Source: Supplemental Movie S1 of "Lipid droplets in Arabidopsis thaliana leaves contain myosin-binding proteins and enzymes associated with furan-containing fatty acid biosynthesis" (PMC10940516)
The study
The authors isolate lipid droplets (LDs, lipid storage organelles) from Arabidopsis thaliana leaves, catalogue their proteins by mass spectrometry, and use fluorescence imaging to examine where candidate proteins are located and how LDs behave in living leaf cells.

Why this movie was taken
To view LDs and actin filaments together in living epidermal cells of true leaves. Plants are two weeks old, wild-type background, expressing Lifeact–Venus (35S promoter), which labels actin filaments. They were soaked in 3 mM mevalonate for 1 day to induce LDs, then stained with BODIPY 493/503, which labels LDs. Both signals were collected through the same GFP filter on a fluorescence microscope (BZ-X800), so both appear green; the authors define punctate structures as LDs and filament structures as actin filaments. Single panel. A white scale bar is drawn without a printed length; no clock is shown and the frame interval is not given in the text available.

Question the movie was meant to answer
How do LDs behave over time in these cells, and what relationship, if any, do they have to actin filaments?

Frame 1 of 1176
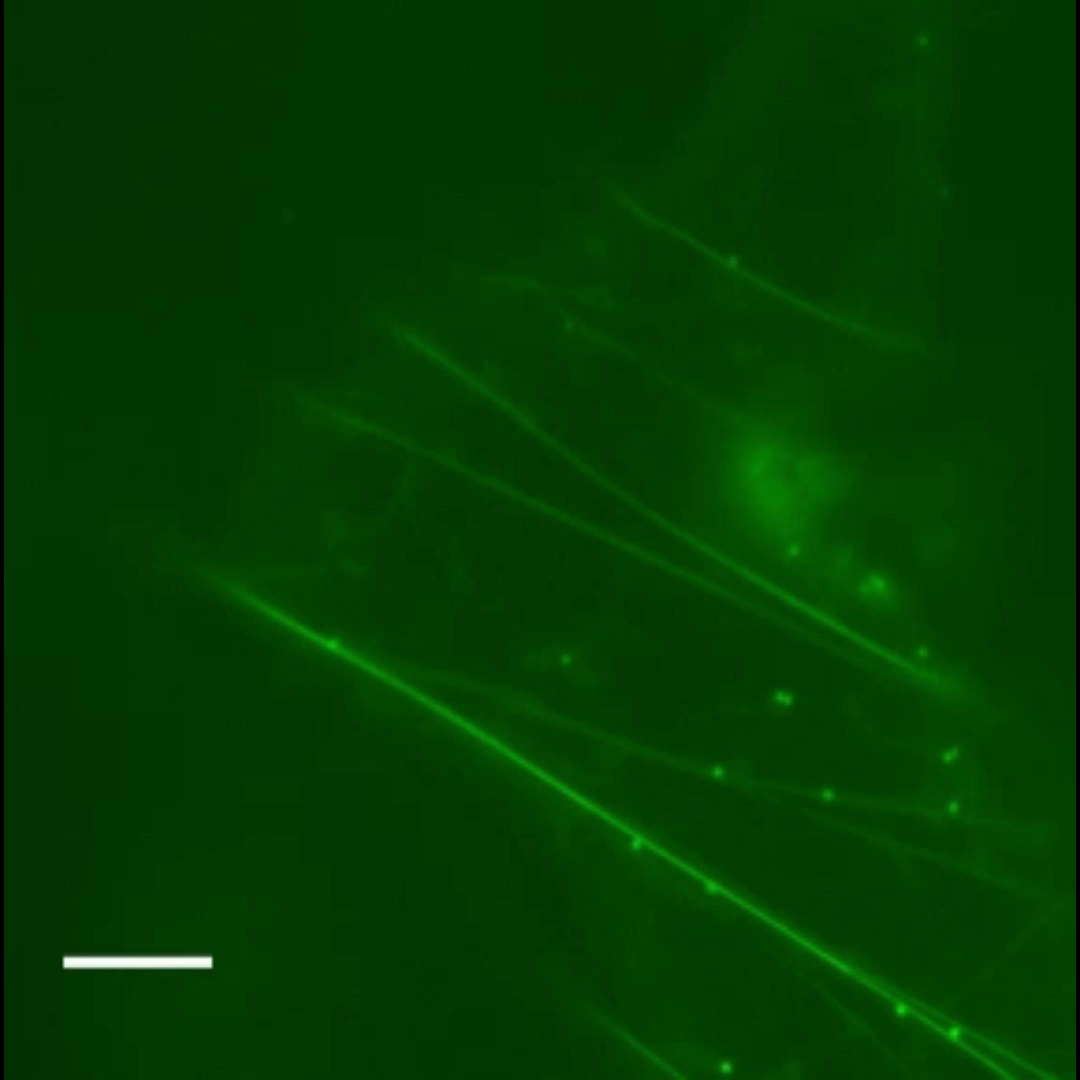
This is the thin layer of cytoplasm in a leaf epidermal cell, normally pressed against the wall by a large central vacuole. Actin filaments bundled into cables run through it. In plant cells generally, myosin XI motors walk along such cables, hauling organelles and driving cytoplasmic streaming. Lipid droplets are neutral-lipid cores wrapped in a phospholipid monolayer and proteins. Mevalonate feeds isoprenoid and sterol synthesis, so the induced droplets probably store surplus sterol as esters. The experiment asks whether droplets travel, and whether actin guides them.

At the start, the cell has a few long, nearly straight Lifeact-labelled cables running in roughly the same direction, the brightest probably a thick bundle. Several droplets lie on or against cables, spaced singly along the brightest one and along a fainter branch. Others sit away from any visible cable, including close pairs that may be touching or simply overlapping. These may be free, or held by filaments too fine or out of focus to see. A diffuse glow with droplets nearby could be the nucleus and its surrounding cytoplasm, though this is a guess.

Because both labels share one filter, shape alone separates droplets from actin, and one still frame cannot distinguish attachment from chance overlap. Motion along the cables would be the stronger test.

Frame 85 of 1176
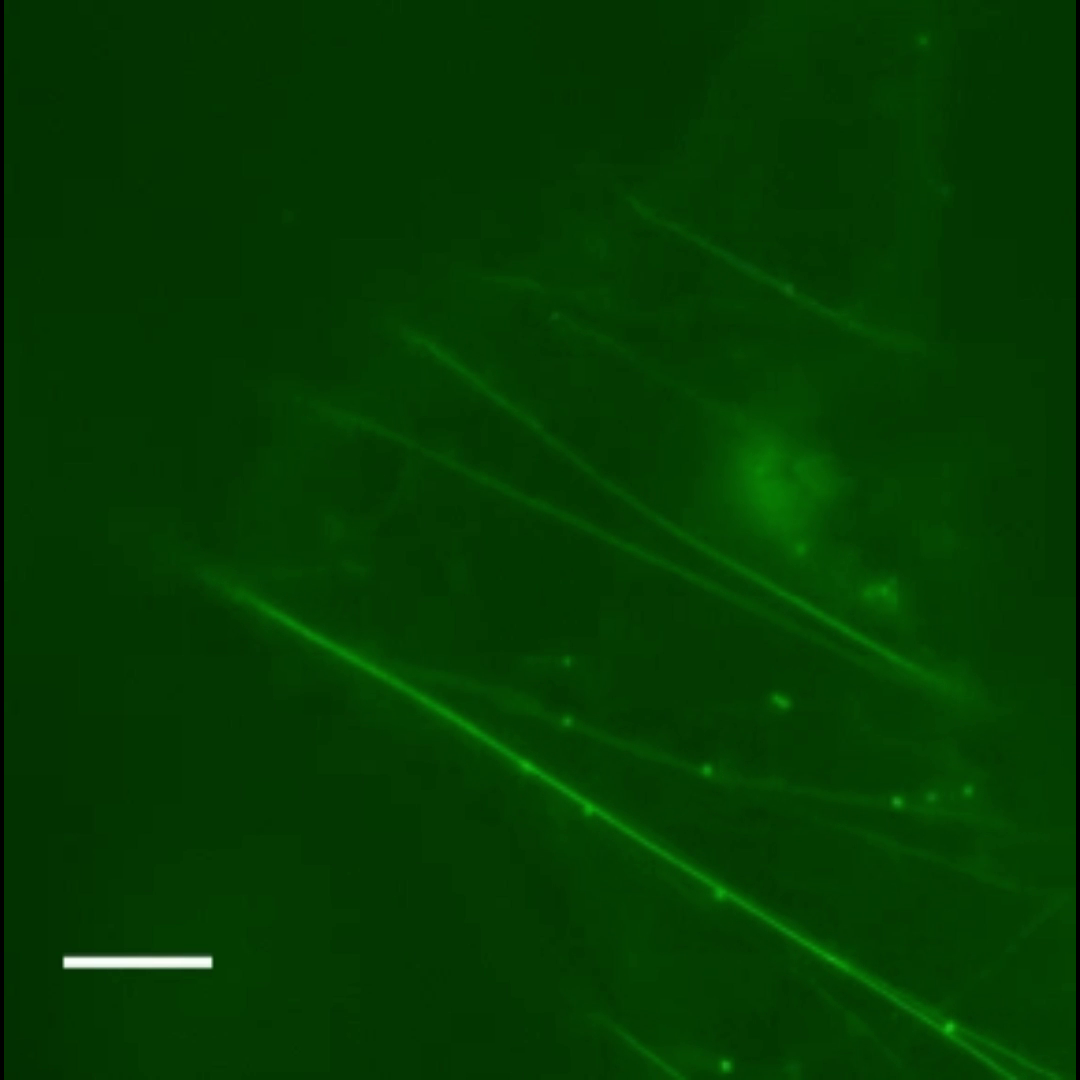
Droplets are now being carried along the actin cables, which is the evidence the first frame could not give. On the brightest cable, one droplet ran off the far end and out of view, and three others followed in the same direction while the cable stayed almost still. Their speeds differ: two closed up and then spread apart again, and a fifth, where the bundle splits, hardly moved. Droplets on the fainter branch travel the same way. Two more join it from a close pair near the cell edge, which seemed to lie off the cables: the pair comes apart, and its members move one after the other along a curved course, turn, and fall in behind the branch's third droplet. A faint filament probably guides them round; in root hairs, mitochondria turn around along curved actin bundles (PMC3953408). The droplet on the cable farthest from the bright bundle lingered, then moved in the opposite direction.

Opposite directions on separate cables, with another off-cable pair staying put, argue against drift of the sample or one uniform flow. Myosin XI stepping toward filament barbed ends would explain this if each cable has its own polarity. The motor might pull droplets directly, or move ER or cytoplasm that carries them; the movie cannot tell which. The pair that stayed put is probably tethered or stalled.

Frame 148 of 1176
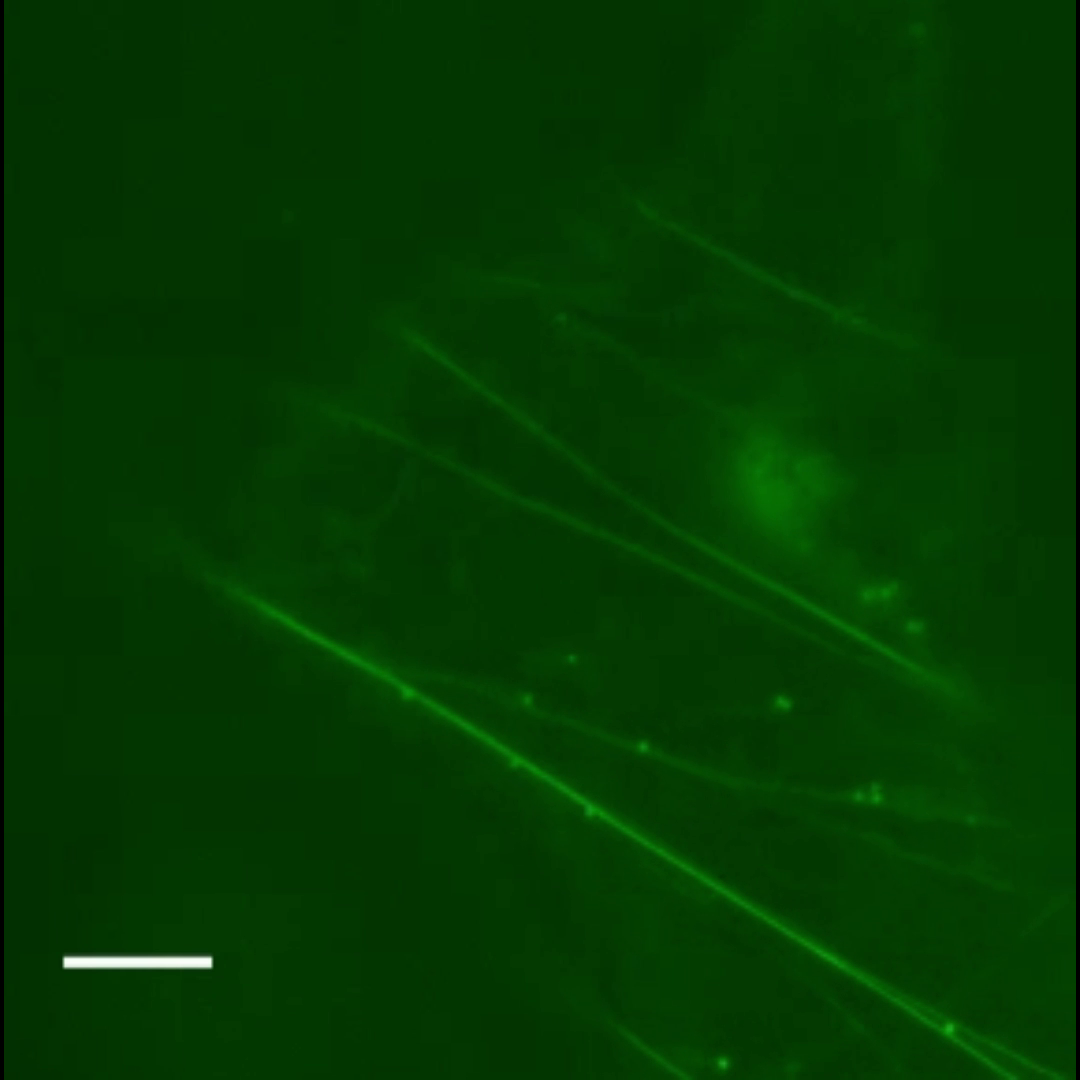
Droplets keep moving along the actin cables, but each at its own pace, so transport looks individually driven rather than carried by a uniform stream. On the brightest bundle, three droplets advance in the same direction as before; the middle one is slower, so the leader pulls away while the third closes in. The droplet at the split stays fixed.

On the fainter branch, the lead droplet advances and then nearly stops while the next keeps coming. Behind them, three droplets bunch as the front one slows and the others catch up. They remain distinguishable, so this shows crowding, not fusion. Local pauses could reflect motor detachment, tethering to ER, or a snag at a filament junction.

The droplet on the farthest cable continues the opposite way, slowing late. Near the presumed nucleus, a punctum separates from a cluster and also moves that way, perhaps along an unseen filament. The off-cable pair barely shifts, and the cables hold their layout, acting as stable tracks.

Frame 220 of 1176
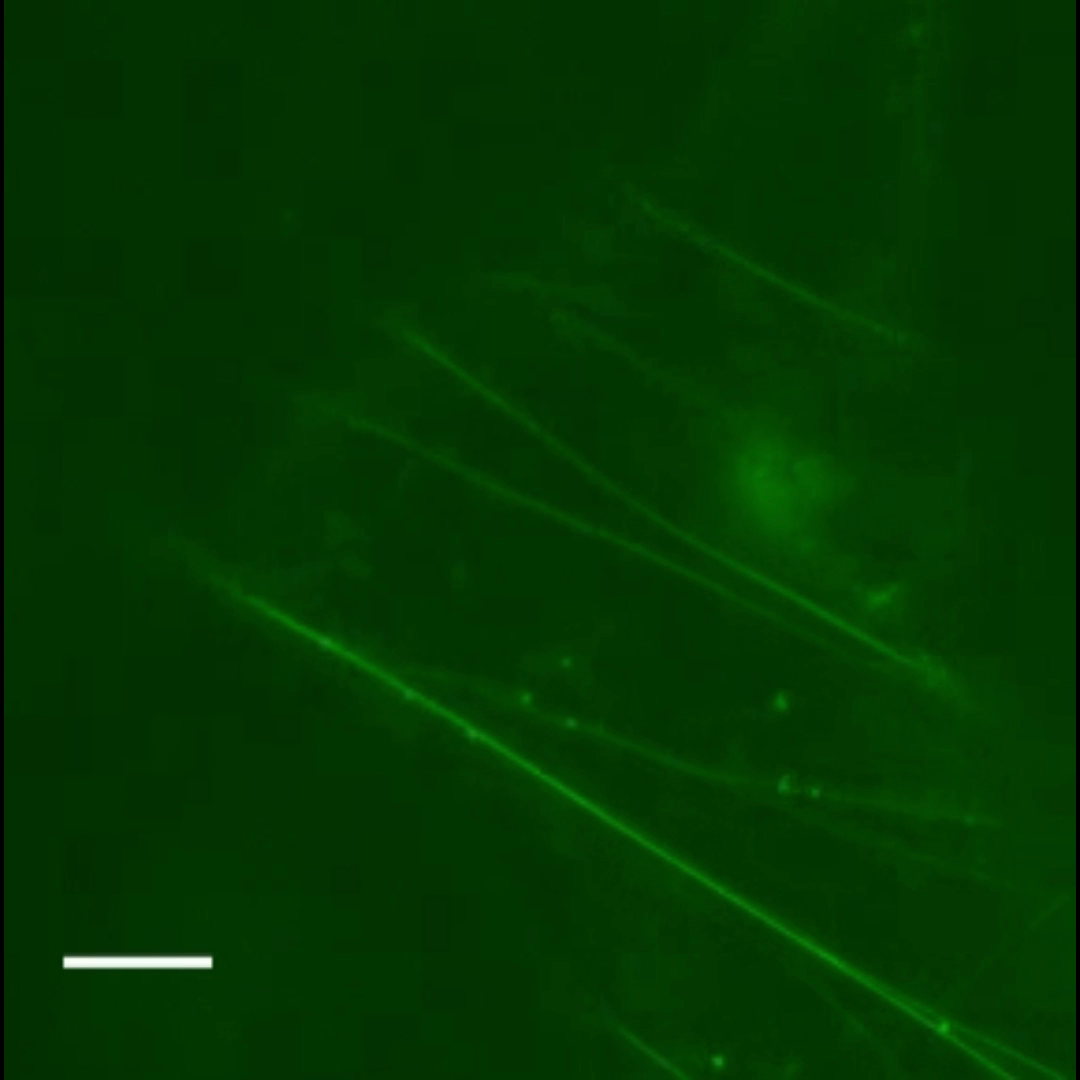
Transport along the actin cables continues, and droplets change pace one at a time, as expected if each one's attachment to the track or motor varies. On the brightest bundle all three still advance, but the leader is now the slowest and the last the fastest, so the train compacts; the leader's earlier pull-away was temporary.

On the fainter branch, the lead droplet stays parked throughout while the next steadily closes in. A passive stream should have moved both, so the parked one is probably tethered or has lost its motor. The crowd of three moves off together, then one stops and falls behind, confirming it had not fused with the others.

The punctum that left the cluster near the presumed nucleus drifts to the neighbouring cable and now overlaps it; capture is possible but unproven. The off-cable pair only reorients in place. A thin curved filament between cables disappears, through severing, disassembly or loss of focus, while the thick cables persist.

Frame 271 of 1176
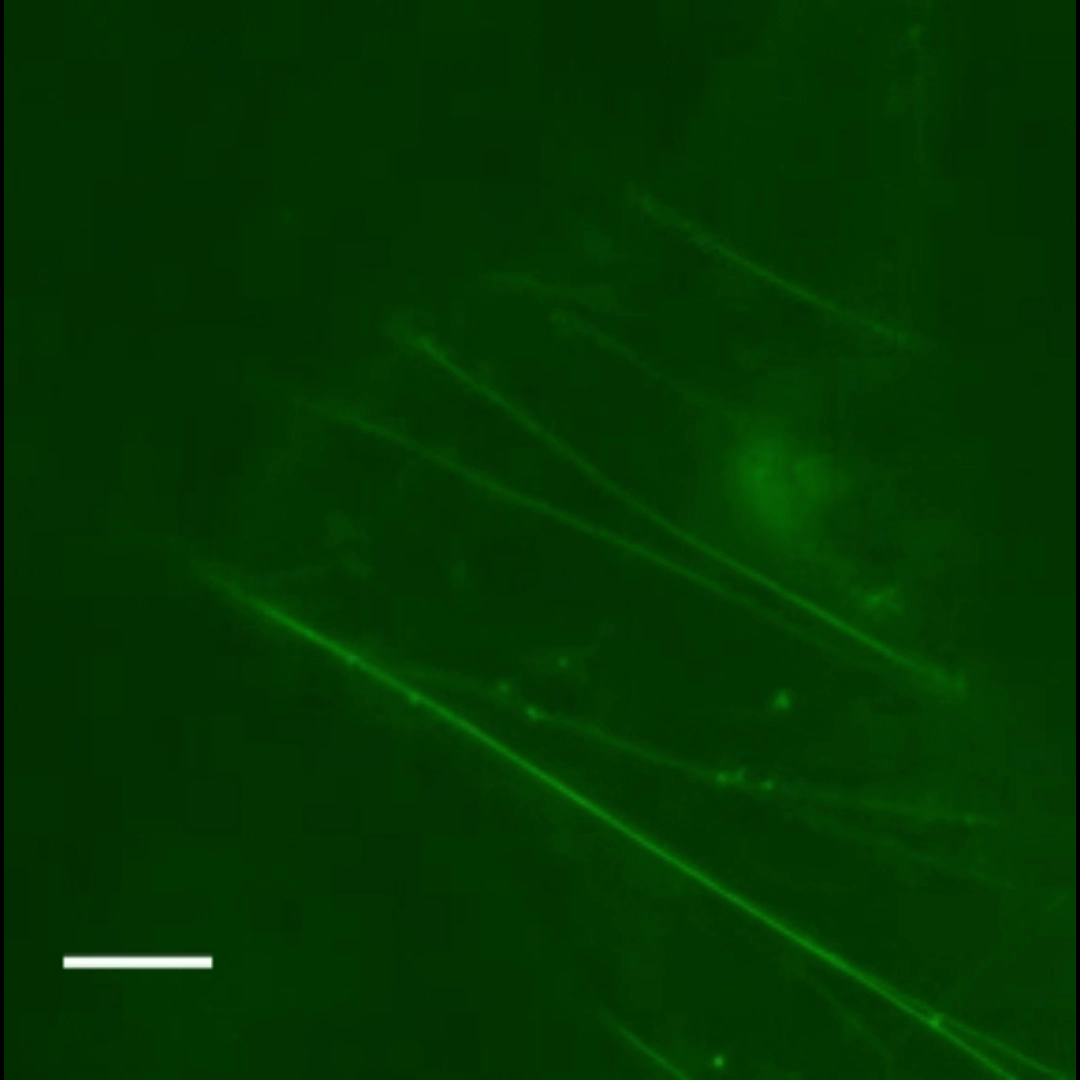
The parked droplet on the fainter branch starts moving again, so its stop was a reversible pause: whatever held it let go, or a motor re-engaged. The droplet behind kept approaching while slowing, and the leader crept off before they touched, so a push by direct contact is unlikely.

Farther back on this branch, the trailing group runs ahead at a good pace, and what looked like one irregular punctum opens into two along the filament. These were therefore neighbouring droplets, not a fused one.

On the brightest bundle, the two following droplets now advance at almost the same speed, keeping their spacing, while the leader becomes hard to follow near the dim far end. Even the droplet at the split has crept slightly along the cable, so it is probably slowed rather than permanently anchored. The off-cable pair and a lone droplet below the bundle stay put, so the movement remains specific to droplets on the tracks.

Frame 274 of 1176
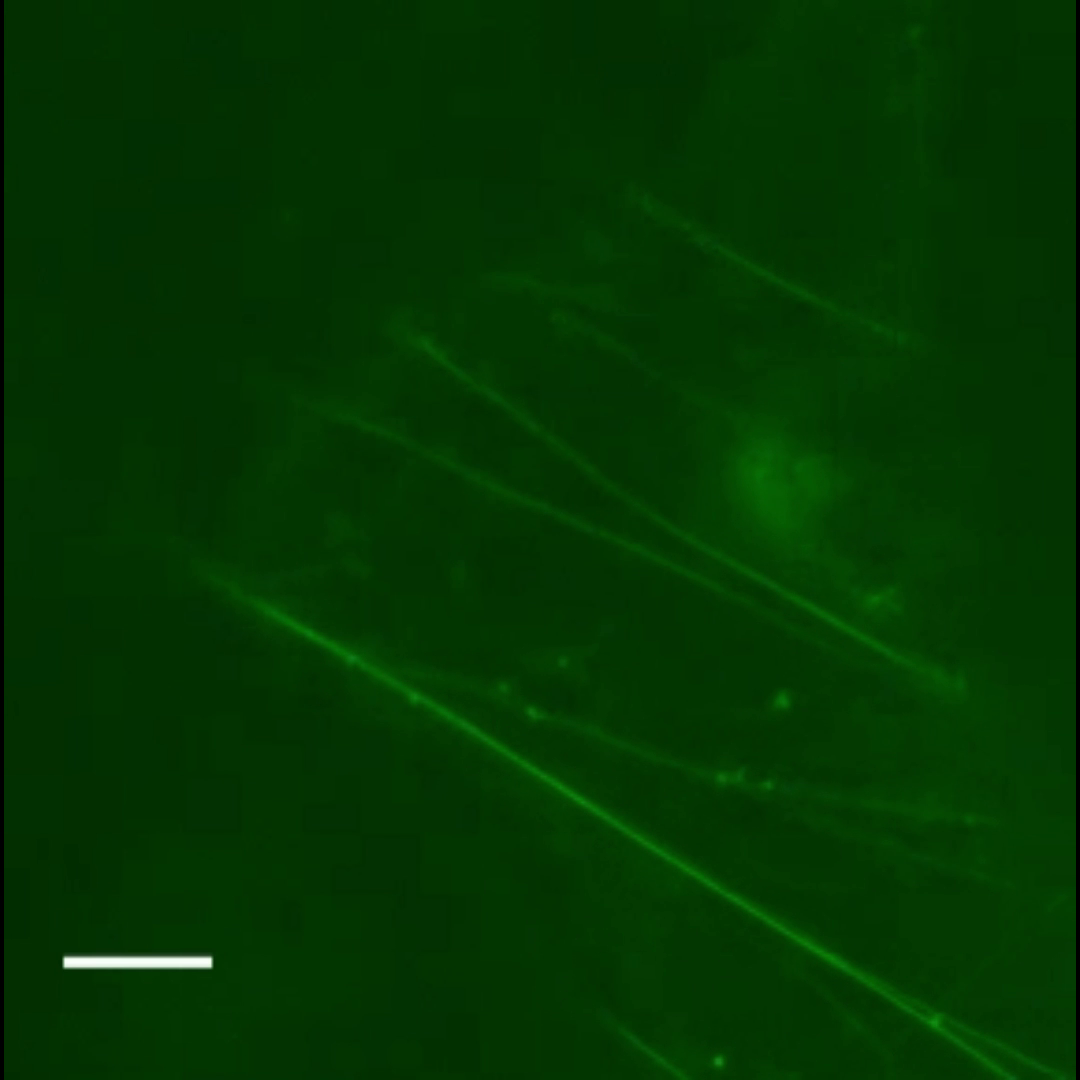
The system did not visibly change over these three frames. The two droplets following each other on the brightest actin bundle, the droplets on the fainter branch and the off-cable pair all keep their positions, and the cables keep their layout.

Because droplets that had been moving at different paces appear still together, this is probably not a shared stop in transport. The interval is most likely too short for a droplet to advance by a resolvable distance, or the video repeats the same exposure. A real pause would have to last much longer, as the parked droplet on the fainter branch did earlier, so the picture of individually paced movement along actin stands.

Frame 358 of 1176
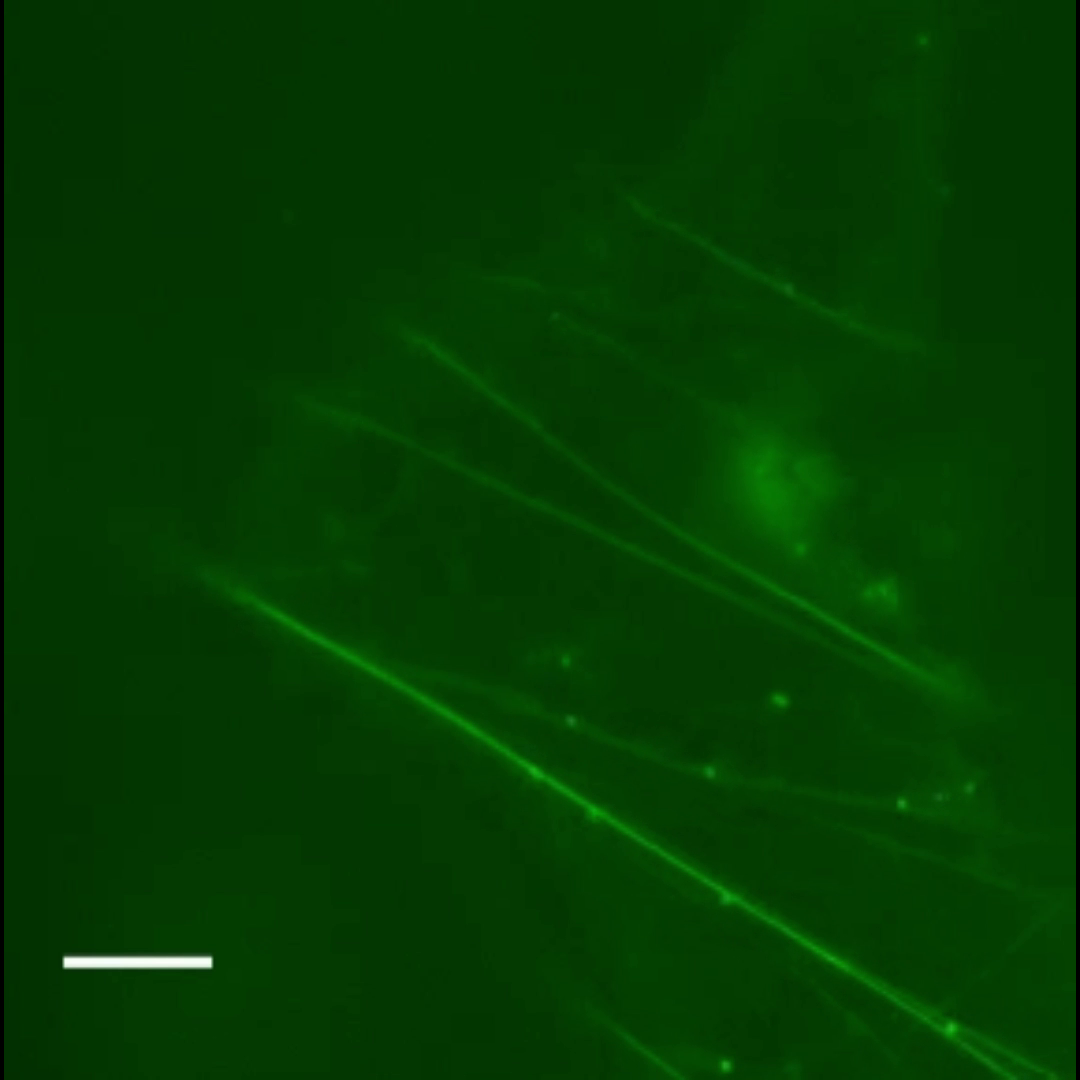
The recording has restarted just after frame 274, so this interval shows the opening transport sequence again, not a new cellular response. Droplets abruptly occupy their earlier positions along the actin cables, the dimmed Lifeact and BODIPY signals recover together, and the same movements follow. Such a simultaneous reset of droplets, filaments and brightness is hard to explain biologically. Each exposure is held for about three video frames, so the stillness around frame 274 was one exposure step, not a pause in transport.

This second view adds detail, not independent support. On the brightest bundle, one droplet runs off the end while the next two slow, nearly touching, then speed up and separate; the droplet behind advances more steadily. On the fainter branch, the front droplet continues while the third soon nearly halts, and the two droplets from near the cell edge again round the bend and come in behind it. The droplet on the farthest cable waits, then moves the opposite way, and the other off-cable pair stays put. Such local pauses fit varying motor engagement or tethering to ER, probably on cables of differing polarity, though neither motors nor ER are labelled.

